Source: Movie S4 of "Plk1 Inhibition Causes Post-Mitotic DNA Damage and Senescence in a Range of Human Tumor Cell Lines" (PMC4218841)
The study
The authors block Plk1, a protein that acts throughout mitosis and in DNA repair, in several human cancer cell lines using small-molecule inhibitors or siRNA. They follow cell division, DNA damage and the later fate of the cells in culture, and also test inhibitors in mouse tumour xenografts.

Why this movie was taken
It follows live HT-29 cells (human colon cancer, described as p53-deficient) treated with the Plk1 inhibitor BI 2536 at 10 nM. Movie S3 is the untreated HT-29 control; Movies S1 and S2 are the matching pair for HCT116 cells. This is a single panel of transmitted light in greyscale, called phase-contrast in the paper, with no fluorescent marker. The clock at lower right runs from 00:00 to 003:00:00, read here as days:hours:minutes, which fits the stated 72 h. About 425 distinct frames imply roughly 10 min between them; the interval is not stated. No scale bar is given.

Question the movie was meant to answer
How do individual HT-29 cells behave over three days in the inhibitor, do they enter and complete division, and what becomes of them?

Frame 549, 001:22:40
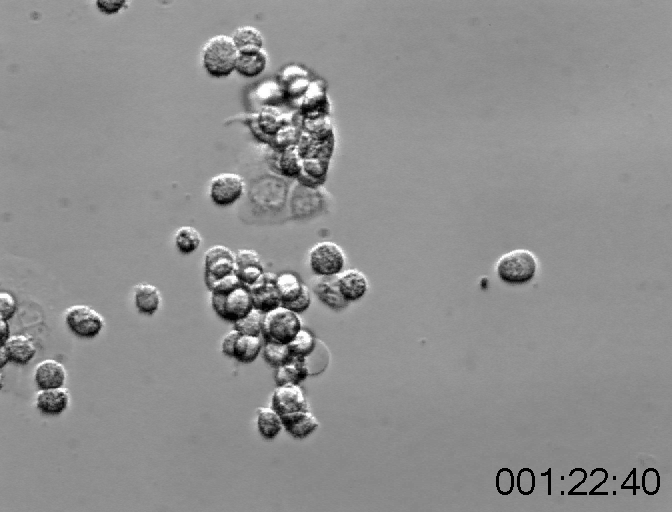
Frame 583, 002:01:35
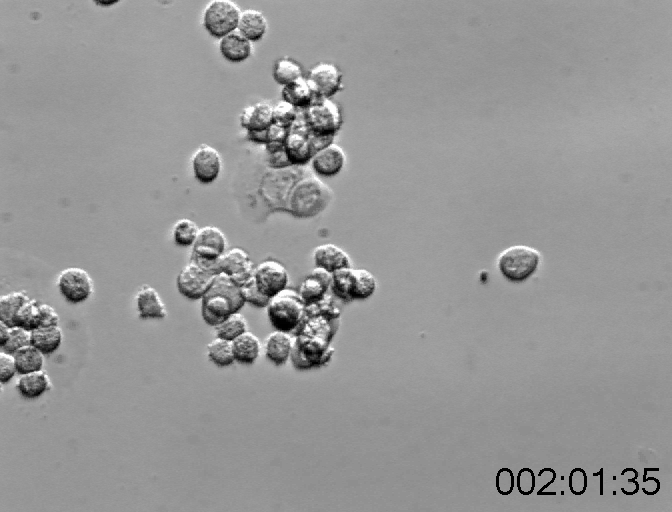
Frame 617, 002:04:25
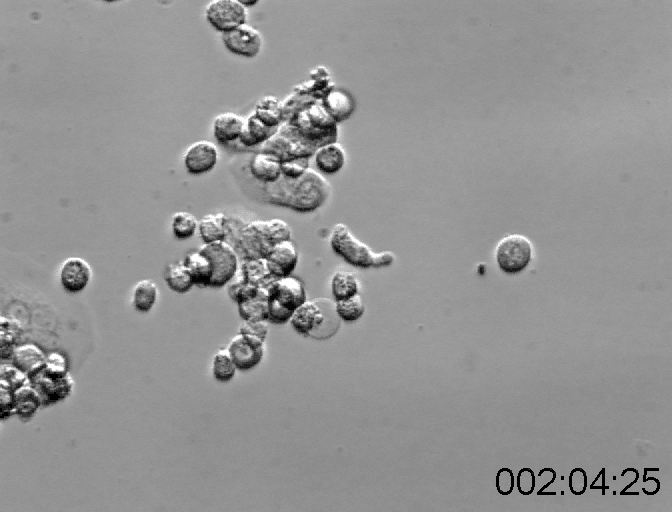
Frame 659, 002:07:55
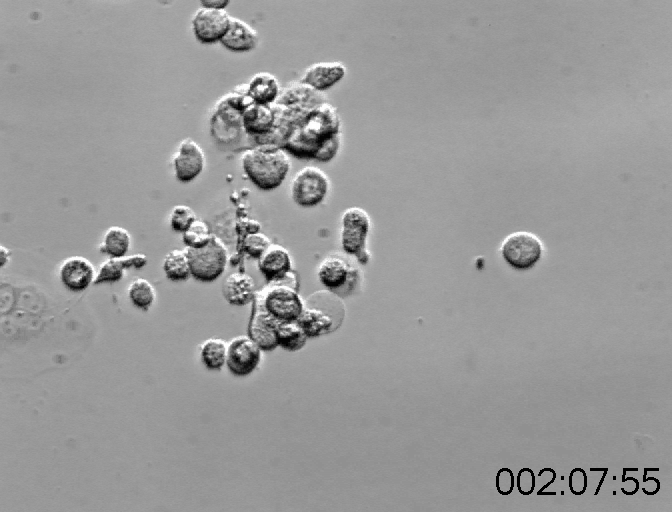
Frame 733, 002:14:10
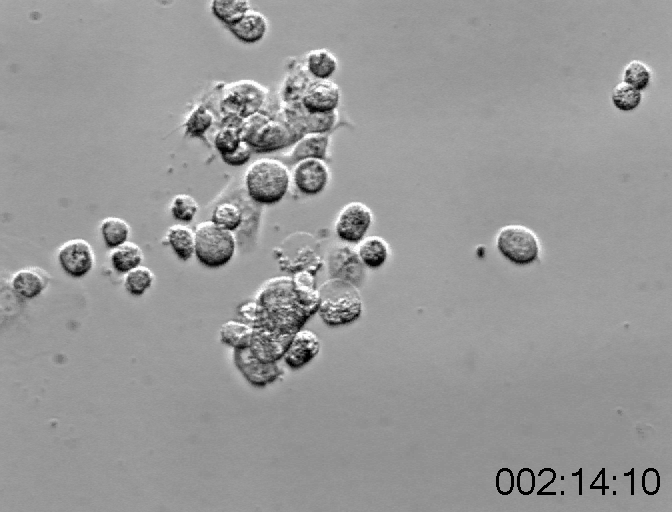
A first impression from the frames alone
Long-round cells lose smooth shape over a few hours, perhaps regardless of when each one rounded. Seen: rounding was spread over about 40 hours, yet smooth spheres still dominate at about 001:23:20. From about 002:00:20 to 002:09:35 lumpy, bent, beaded, blebbing and spreading cells appear in several separate groups. Established: a cell's fate in mitotic arrest is often described as a race between its own cyclin B loss and death signalling, which would keep fates as staggered as entries. Inference: loss of arrest tied to time in drug or dish (drug decay, exhausted medium, depletion of a survival protein) would fit better. The heaps broke most histories, so the synchrony is an impression and not a measurement.

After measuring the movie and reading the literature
Drug-arrested cells change shape at scattered times
Colon cancer cells held round by a Plk1 inhibitor do change shape at around two days, but the few that could be followed changed at scattered times from about 30 to 64 hours, so a shared release is not shown.

What cannot be tested comes first. The claim needs entry and end for many cells, a drug and medium renewal, and a marker of mitotic exit. Only three cells gave both times, and the other tests are absent. The clock-time idea is therefore unsupported and not strictly excluded for the population.

The reader saw that HT-29 cells held round by BI 2536 seem to lose their smooth outline together at 47-58 h. The shape changes are real: in that window a trio cell blebs and bends, beaded remnants form and cells spread. The file has no splice or duplicate.

They are not confined to the window. Of ten changes I could place, five came before it (29.5 to 45 h), four inside and one after, at about 64 h. This hand-picked sample undercounts heap cells changing inside the window, so a broad cluster near two days remains possible.

The best evidence is one cell. K1 was flat until 39.9 h, rounded at 40.9 h, was followed frame by frame through the heap, and stayed a smooth sphere until about 63 h. K0, rounded at 28.5 h, was bent by 48.6 h, though partly hidden from 44 h. T rounded at about 29-30 h and became irregular at 55-57 h. These arrests last about 16-25 h. Another flat cell rounded at 55-56 h and held at least 14 h, whereas an untreated cell then divided within about an hour, which argues against lost inhibitor. The control, covering about three times the area, still divides, which argues against simple medium exhaustion.

Against my reading, some early small cells stayed round 35 h or more, longer than the three late cells, as a partial time-in-drug effect would predict. Outline is also a poor marker: K1 was still round with a nucleus-like interior at 66 h, and a rod-shaped cell became round again. Automated counting failed its control.

The paper already describes the bulk event: arrest to 48 h and 'abrupt apoptosis', PARP cleavage faint at 48 h and strong at 72 h, and mitotic marker lost by 72 h at higher doses but kept at 10 nM MLN0905. Single-cell work, including HT29, times fates from each cell's own entry. A long, variable per-cell arrest is the most economical account; its cause here is inferred.

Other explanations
1. Time in drug or dish shortens arrest in part, on top of a per-cell timer: about 18%. For: 35 h or more by outline in some early small cells against 16-25 h in 3 late cells. Against: K1 outlasted the window; late cells are larger, perhaps of different history; outline is a poor exit marker (K1 round at 66 h with a granular nucleus-like interior).
2. Drug decay near 48 h: about 4%. Against: K1 unchanged to 63 h, a cell rounded at 55-56 h held at least 14 h, while the untreated cell followed in S3 went from rounding to division within about an hour. Fig S1 keeps pHisH3 in HT-29 at 10 nM MLN0905 to 120 h, a different compound.
3. Exhausted medium: about 4%. Against: S3 covers about three times the area at 72 h and still divides. Media handling for the movies was not found.
4. Heap or contact effects: about 3%. The trio changes outside a heap.
5. Splice or duplicate artefact: about 1%; none found.

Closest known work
Nearest: PMC5997697 (opened, passages), reanalysis of Gascoigne and Taylor 72 h single-cell data: in RKO, death and slippage rates rise with length of arrest; HT29 and HCT116 fates fit Gamma distributions regardless of the drug. Same: HT29, timed from each cell's own entry. Differs: other antimitotics, no Plk1 inhibitor; RKO cells were synchronised.
PMC3006339 (opened, passages): unsynchronised cells in a kinesin-5 inhibitor; mean arrest to slippage 12.4-30.4 h by line, with stochastic competition between death and slippage. No HT-29 in the passages read.
PMC4868679 (opened, passages): Mcl-1 loss defines time to death in arrest; HT29 more prone to death in mitosis in taxol.
Search result only: PMC9229367, PMC7893169.
Left as new: nothing established; only three per-cell durations in HT-29 under BI 2536.

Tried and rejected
Thresholding with circularity: heaps merge, almost no single objects. Sphere-template counts in S4 and S3: failed the control, not used. Lone right-hand cell not scored: bilobed at the start, irregular interior, no clear entry. Flat cells at 36-37 h and 43-46 h in the upper heap not scored as exits, since they may never have rounded. Two calls stopped on missing even-numbered frames (15, 17) and were rerun in part. K0/K1 swap checked at every decoded frame, 507-585: K1 holds; K0 is overlapped from 44 to 48 h.

